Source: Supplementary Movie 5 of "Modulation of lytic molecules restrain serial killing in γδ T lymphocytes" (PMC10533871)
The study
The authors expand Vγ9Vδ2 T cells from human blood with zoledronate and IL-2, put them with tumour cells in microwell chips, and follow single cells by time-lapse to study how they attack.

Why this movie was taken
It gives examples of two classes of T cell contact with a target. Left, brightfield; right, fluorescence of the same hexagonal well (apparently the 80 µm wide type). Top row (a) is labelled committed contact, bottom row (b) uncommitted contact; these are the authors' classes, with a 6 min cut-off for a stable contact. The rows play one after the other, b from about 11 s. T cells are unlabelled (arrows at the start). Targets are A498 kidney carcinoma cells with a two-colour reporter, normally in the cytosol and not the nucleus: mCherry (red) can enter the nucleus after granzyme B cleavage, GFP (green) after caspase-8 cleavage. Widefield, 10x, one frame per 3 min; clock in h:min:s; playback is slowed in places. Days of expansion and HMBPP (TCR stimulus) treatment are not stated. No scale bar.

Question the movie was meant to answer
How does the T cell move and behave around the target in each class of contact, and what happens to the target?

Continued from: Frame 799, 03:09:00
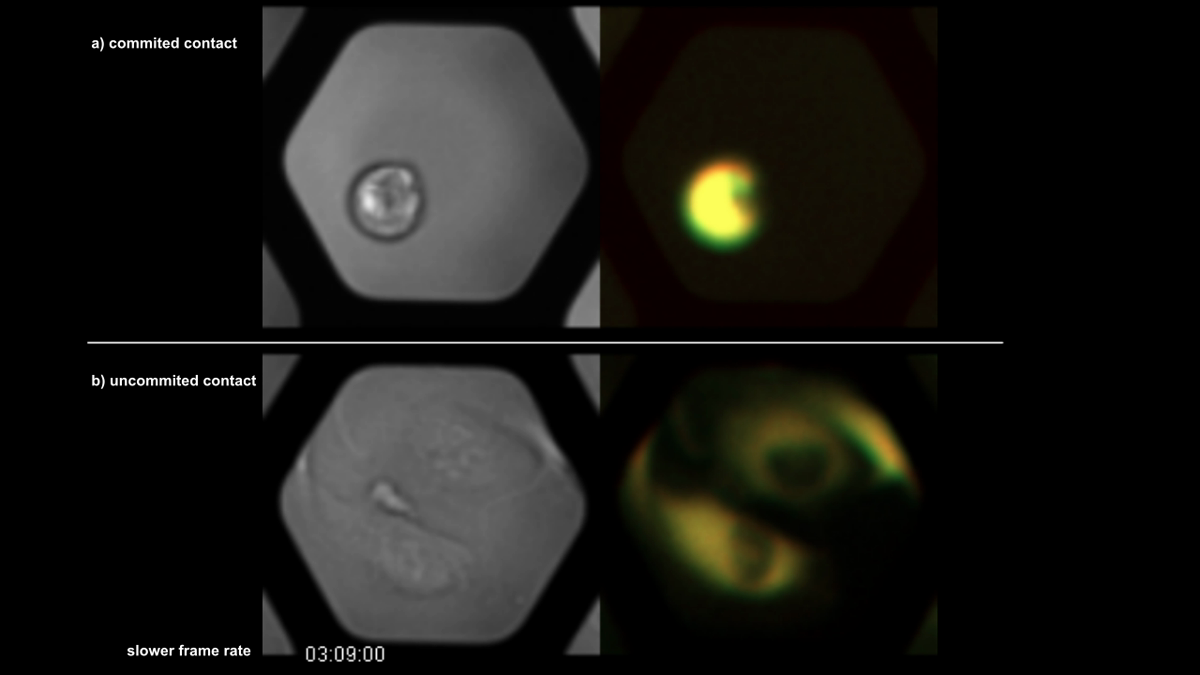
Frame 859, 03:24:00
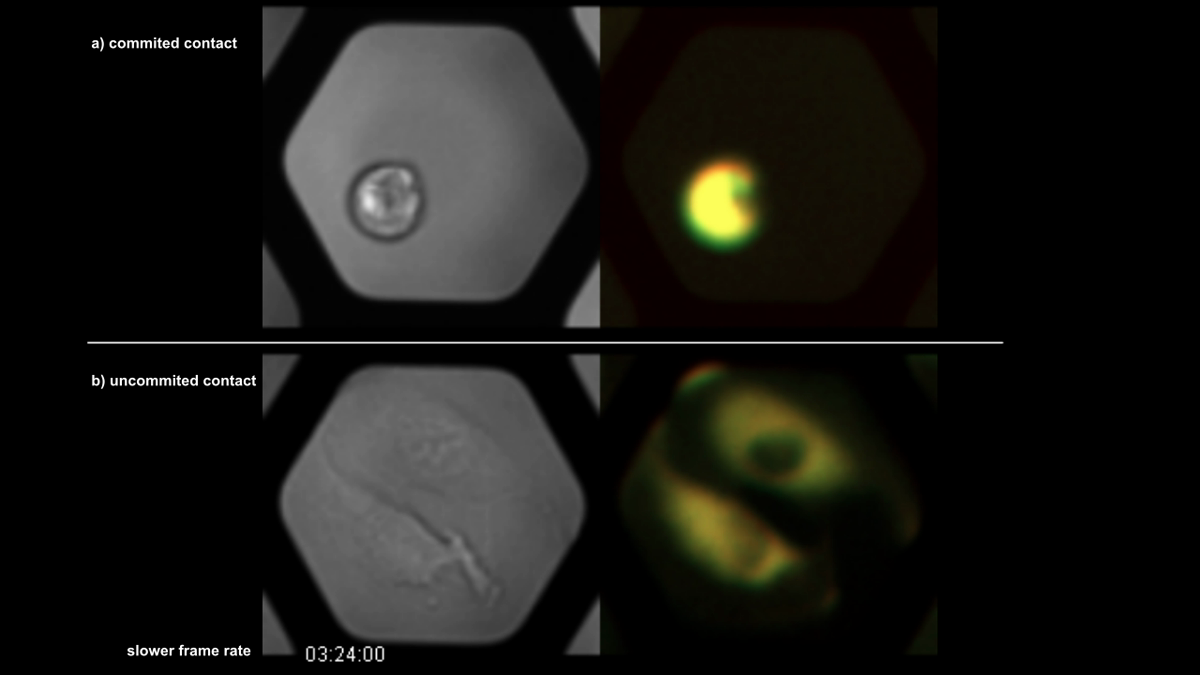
The T cell stays mobile even during prolonged target contact, crawling along the lower carcinoma cell's edge in the gap between the two targets. It advances about 30 µm in 15 min, pausing from 3:15 to 3:18, and narrows into a thin, forked body probing ahead. The targets' margins probably guide it. It has lingered at this edge beyond 6 min without a fixed site, so contact time alone does not mean commitment; receptor signals probably remain too weak or scattered to build a stable synapse.

The lower target's cytosol draws into a short point where the T cell passes at 3:18–3:21. The T cell may pull or press on this edge, or the edge may be ruffling by itself. The lower nucleus loses contrast: relative to its cytosol it fills from about 0.42 to 0.63 in mCherry and 0.46 to 0.67 in GFP. An equal rise fits thickening cytosol as the cell begins to contract, or cleavage of both reporters, and does not favour granzyme B or caspase-8 alone. The upper target, whose nucleus stays dark, loses its wall-side fold as reporter thickens around the nucleus, and a small fold forms at another wall by 3:24. Both targets remain spread. The committed well remains held at 2 h.

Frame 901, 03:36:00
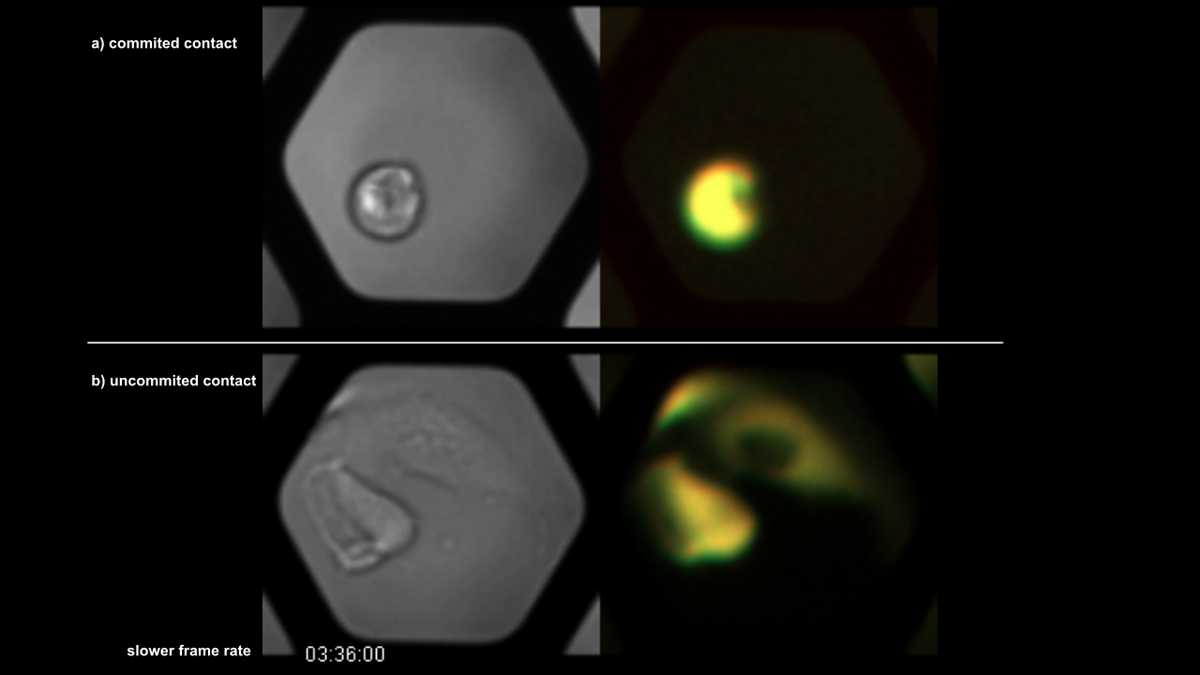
The lower carcinoma cell abruptly pulls in its margin on the T cell's side, the first large retraction in the uncommitted well. Its thin lamella mostly disappears between 3:27 and 3:30, and the thicker body then shortens to a wedge, about 12 µm shorter by 3:36, with a folded edge. Strong actomyosin contraction with loss of adhesions would do this. It resembles the committed target's early contraction, so a hit delivered without a stable stop is possible. Rear retraction of a migrating cell is also possible, and the target has not become a ball.

The T cell is probably the slim, pronged body with little reporter that lies along the retracting edge at 3:30 and 3:33 and as a short bar at 3:36. Spikes beside it contain reporter and so include target membrane, which makes the identification uncertain. If it is right, the T cell is carried back with the edge and stays in contact.

The lower nucleus has nearly matched its cytosol by 3:27 (about 0.7 in both fluorophores) and is then hidden by thickened cytosol, so granzyme B and caspase-8 remain unassigned. The upper target stays spread with a dark nucleus while its wall-side fold enlarges, so the contraction is local. The committed well remains held at 2 h.

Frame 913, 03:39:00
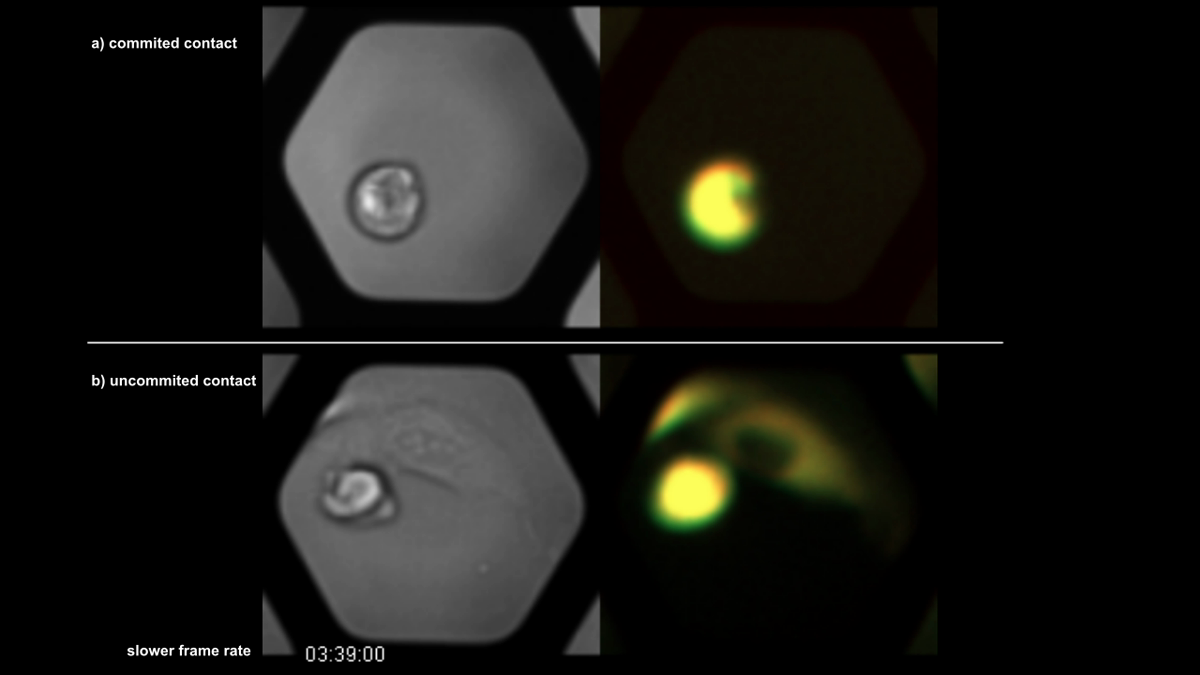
The lower carcinoma cell completes its collapse, becoming a compact ball roughly 20 µm across within 3 min. This argues against the rear retraction of a migrating cell, since the whole wedge lost its spread footprint and its far end drew in by about 12 µm. From the first lamella loss, rounding took about 12 min, similar to the committed target. A lethal hit, perhaps perforin-driven calcium influx and contraction, is therefore plausible without a stable T cell stop; mitotic rounding is less likely at this speed, but death is not shown.

A small lobe on the ball's inner side has little reporter and may be the T cell, carried in or still holding on, but a bleb would look similar. "Uncommitted" thus need not mean harmless.

The target keeps both fluorophores, arguing against gross rupture, but saturation hides its nucleus, so granzyme B and caspase-8 remain unreadable. The upper target stays spread with a dark nucleus, so the collapse is confined to one cell. The committed well is still held at 2 h.

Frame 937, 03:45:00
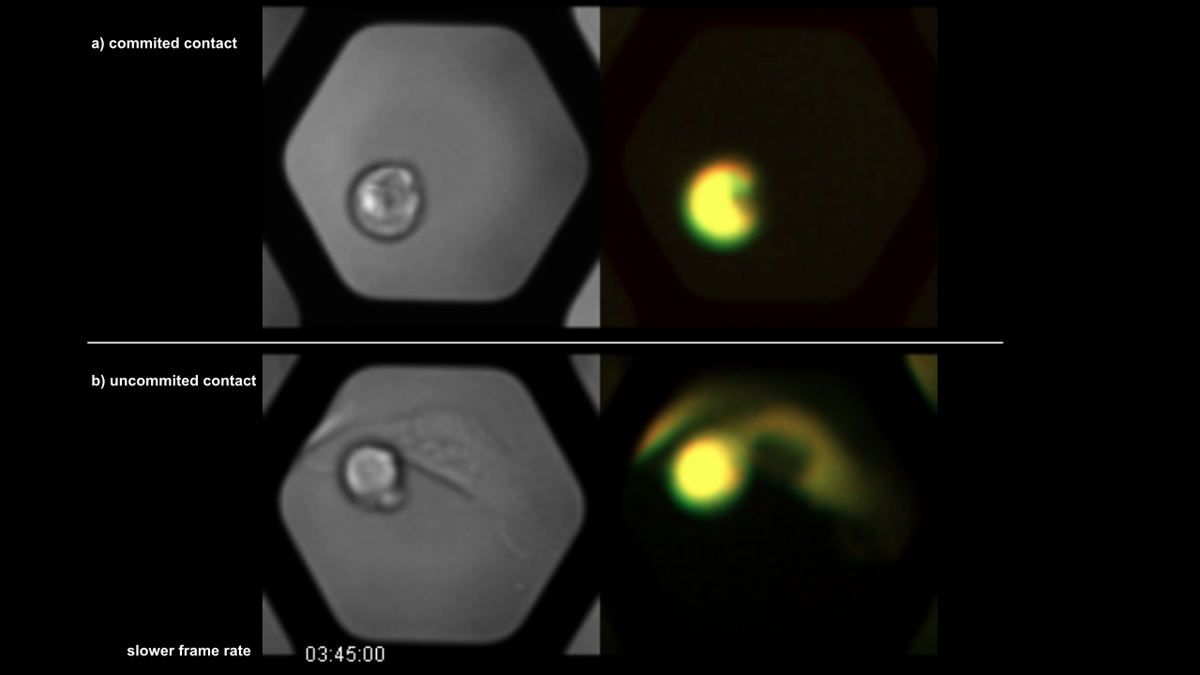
The collapsed carcinoma cell finishes rounding and loses its grip on the substrate. Its folded surface smooths into a sphere by 3:45, as cortical tension would produce once adhesions are gone, and it shifts roughly 7 µm to the upper target's margin, which it now touches or overlaps. Drift, T cell pulling or residual attachment to its neighbour could move it. It neither respreads nor divides.

The small lobe persists on the ball, moving around its underside and partly back. It holds little reporter, whereas a bleb should carry cytosol, so it is now more likely to be the T cell, still attached while crawling or rolling with the target. If so, contact lasts at least 6 min after collapse, blurring the "uncommitted" label.

The target retains both fluorophores, but saturation still hides granzyme B and caspase-8 readout. The upper target stays spread with a dark nucleus as its wall-side fold dims and thins, continuing its usual edge cycling. The committed well remains held at 2 h.

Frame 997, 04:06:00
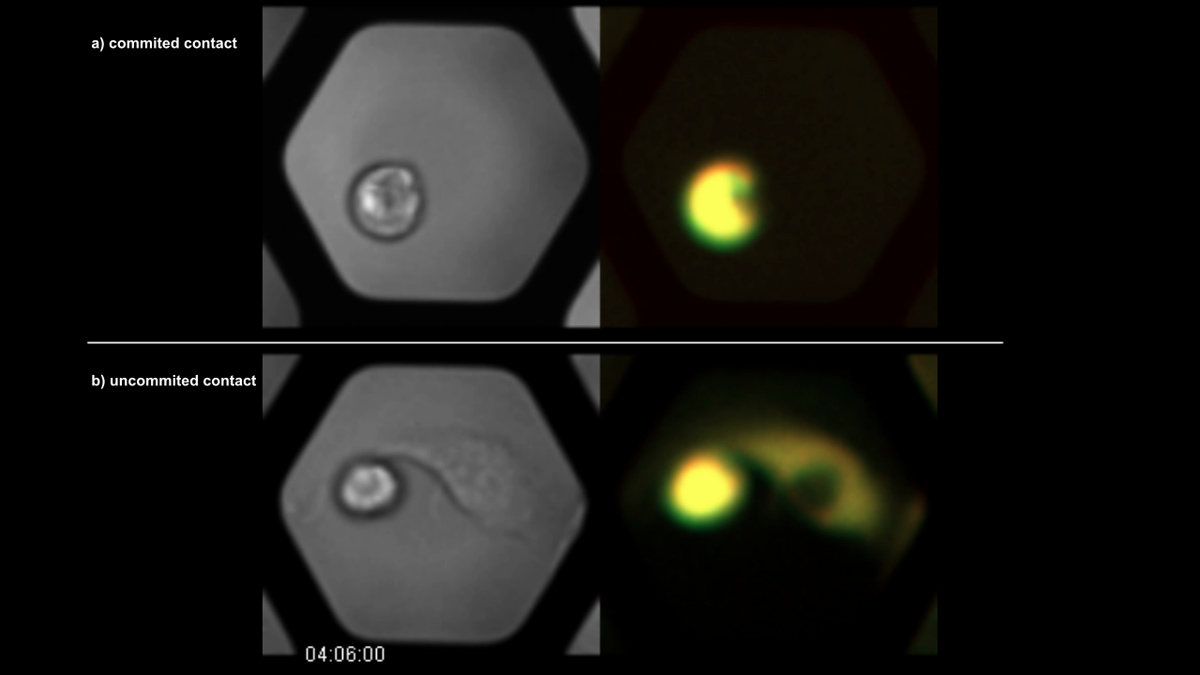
The upper carcinoma cell repolarises away from its collapsed neighbour, as healthy, migrating epithelial tumour cells can. Its nucleus shifts roughly 13 µm toward the far wall, its wall-side fold near the ball fades away by 4:06, and a new fold grows at the opposite wall from about 3:54, strongest at 4:03. The trailing side narrows to a tail reaching toward the ball. Whether the collapse or chance steers this is unknown. Its nucleus stays dark, so neither protease's cleavage is detectable.

The small lobe, probably the T cell, works back and forth on the ball's underside: it is on the outer side at 3:48, below at 3:51 and again, clearly, at 3:57. Spikes and corners at 3:54 and 4:00–4:03 could be its processes or target blebs; by 4:06 the outline is smooth and no T cell is identifiable. It may lie above or below the ball, or beneath the neighbour, so departure is unproven. The ball's reporter signal lacks the deep pocket seen in the committed pair.

The collapsed target neither respreads nor divides about 27 min after rounding, but it retains both fluorophores and saturation hides its nucleus, so death and route remain unproven.

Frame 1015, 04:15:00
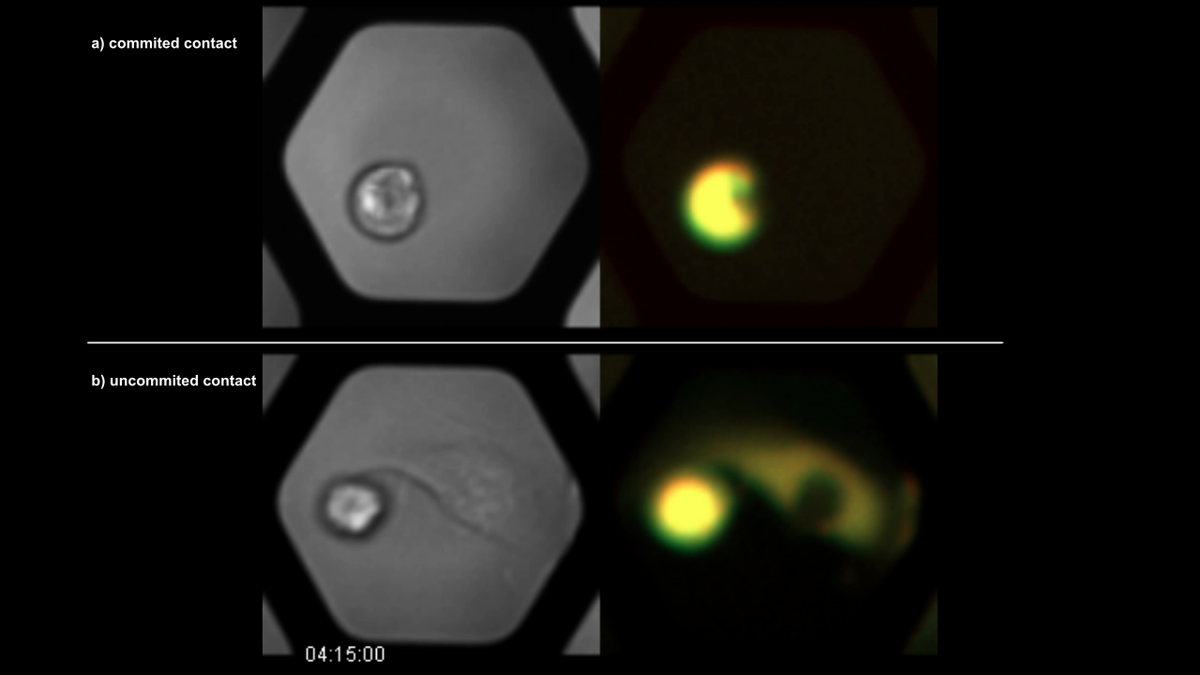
The T cell has probably not left the collapsed target. A small lobe projects from the top of the ball at 4:12, beside the neighbour's tail, and carries no matching reporter bulge, as expected for an unlabelled cell rather than a cytosol-filled bleb. Smaller corners on the ball's inner underside at 4:09 and 4:15 could be the same T cell circling it, or separate processes from a T cell mostly hidden above or below. Either would mean restless contact rather than a fixed synapse, unlike the pocketed T cell in the committed pair. Blebs remain possible for the corners.

The ball slides about 6 µm away from its neighbour's body, so it is still loosely anchored. It neither respreads nor divides 36 min after rounding and keeps both fluorophores, while saturation still hides granzyme B and caspase-8 readout.

The upper carcinoma cell stays spread, with its far-wall fold shifting and brightening. Its nucleus remains sharply dark, so neither protease's cleavage is detectable there. The committed well is still held at 2 h.

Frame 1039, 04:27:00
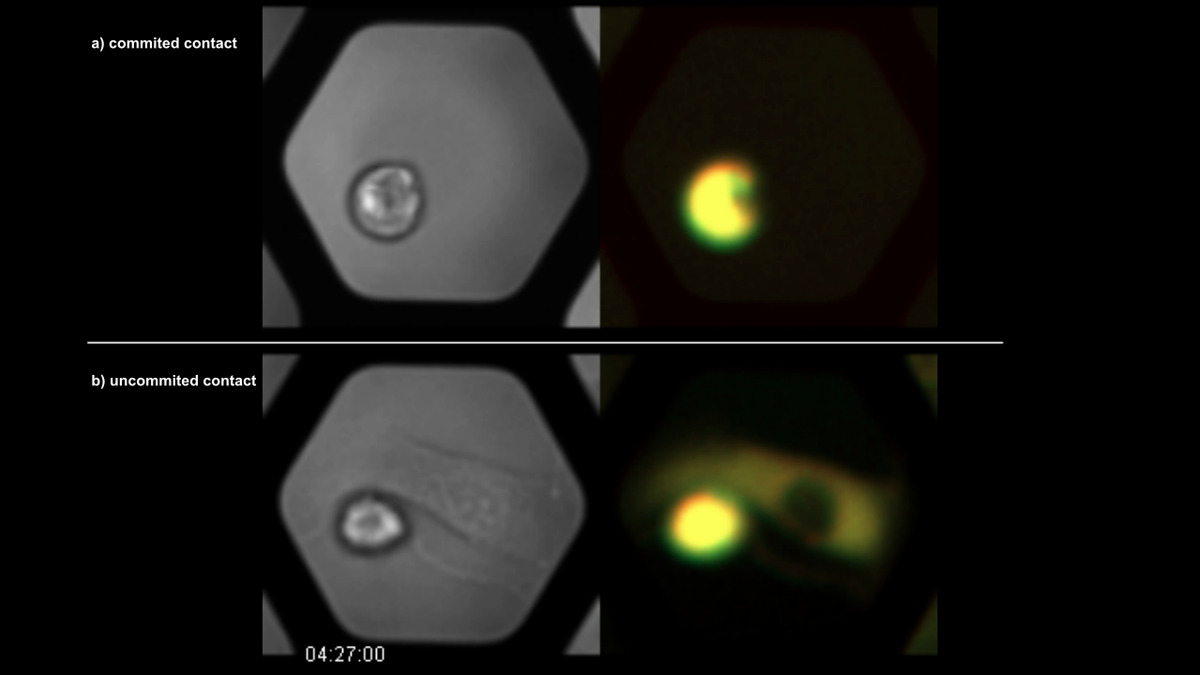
The T cell probably still crawls over the collapsed target, now 48 min after rounding. A small lobe points from the ball's outer side at 4:21 and from its top by 4:24, each time without a matching reporter bulge, as expected of an unlabelled cell. The corner facing the neighbour at 4:27 may be the same lobe or a bleb. Such rapid repositioning suggests surface probing instead of a fixed synapse, and makes departure around 4:06 less likely. The ball slides about 7 µm, so it remains loosely held, and neither respreads nor loses its fluorophores; saturation still hides granzyme B and caspase-8 readout.

The upper carcinoma cell spreads into substrate the lower cell vacated. A thin lamella with a ruffled edge appears below its nucleus at 4:18 and reaches about 10 µm out by 4:27, probably driven by actin polymerisation. Its tail broadens and its far-wall fold fades, so its earlier polarity is weakening. Its dark nucleus shows no detectable cleavage by either protease. The committed well remains held at 2 h.

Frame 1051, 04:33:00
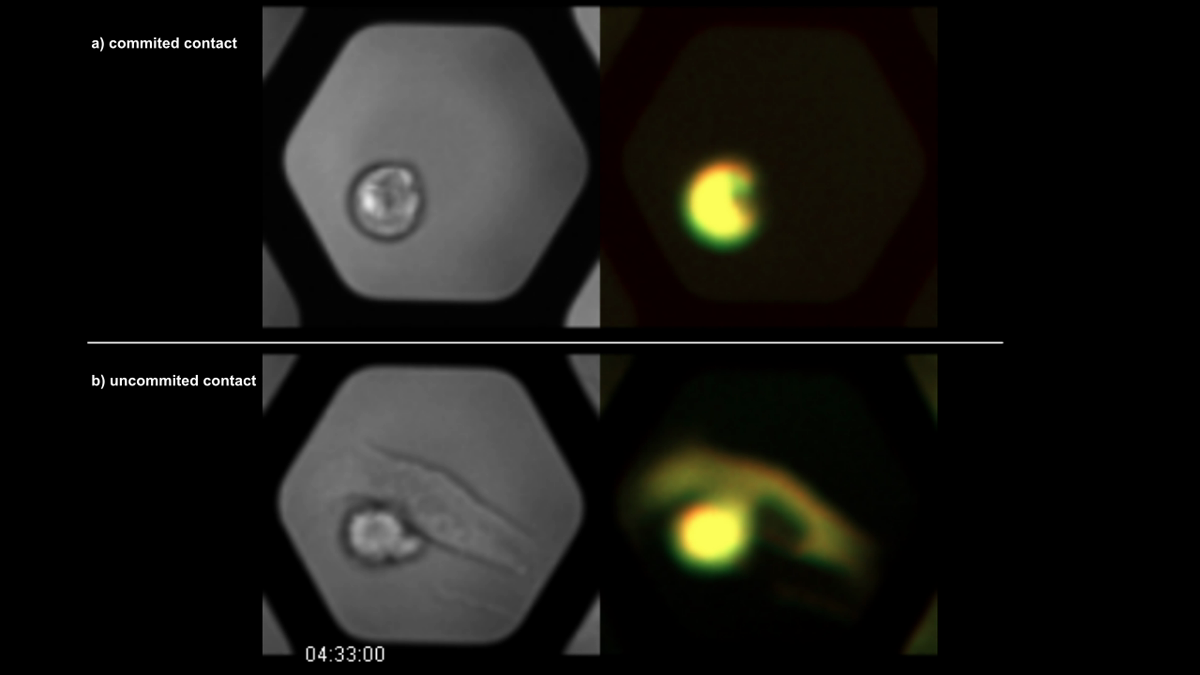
The upper carcinoma cell, still spreading at 4:27, now abruptly pulls in its far side. Its upper far margin withdraws by up to about 12 µm, roughly two-thirds of it by 4:30, leaving a sharp, reporter-rich fold, and its nucleus shifts about 9 µm back toward the ball and is squeezed into an elongated shape. Actomyosin contraction with loss of adhesions probably drives this. It recalls the lower target's first retraction, so an early hit is possible, but a faint lamella still reaches out below and the cell remains elongated, so another repolarisation fits equally well. The nucleus stays dark, so neither granzyme B nor caspase-8 cleavage is detectable.

A lobe roughly 8 µm wide emerges by 4:33 between the ball and this cell's lower margin, with no matching reporter bulge, strengthening its identification as the T cell. It may bridge both targets, but the contraction began before the lobe became clear, so touch cannot be named as its cause. The ball, 54 min after rounding, stays collapsed and retains its fluorophores. The committed well is still held at 2 h.

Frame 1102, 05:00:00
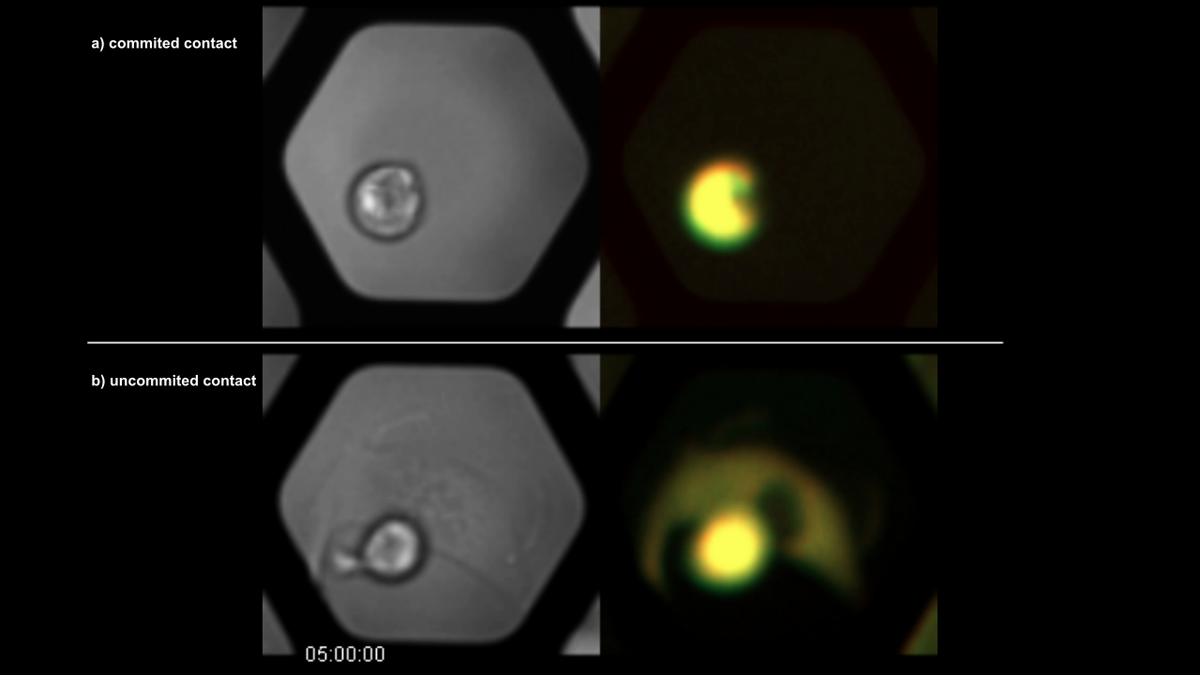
The T cell makes a round trip between targets, so even the collapsed carcinoma cell does not hold it. At 4:36 its lobe is on the ball's other side, wedged against the neighbour, whose reporter has a dark gap there. At 4:39 an elongated, unlabelled cell stretches from the ball's side along the upper target's lower margin; at 4:42 it is spiky and alone near that cell's far tail, roughly 35 µm from the ball, which now has no lobe. It overlies the tail at 4:45 and by 4:48 reaches the ball again as a slim body. Leaving and return are thus visible step by step, which shows that the earlier lobe was very probably this T cell. From 4:51 to 4:57 it moves around the ball's underside, and at 5:00 it stretches outward, joined by a narrow neck, perhaps a trailing uropod.

The upper carcinoma cell respreads. Its sharp fold relaxes, a faint ruffled lamella advances by 4:51, and its nucleus becomes rounder and stays dark. Its 4:33 contraction was therefore probably repolarisation, not a lethal hit, and this touch triggers no collapse.

The ball stays rounded 81 min after collapse, even while apparently free of the T cell, so sustained grip is not what keeps it round. Retained, saturated reporter still hides granzyme B and caspase-8 readout. The committed well remains held at 2 h.

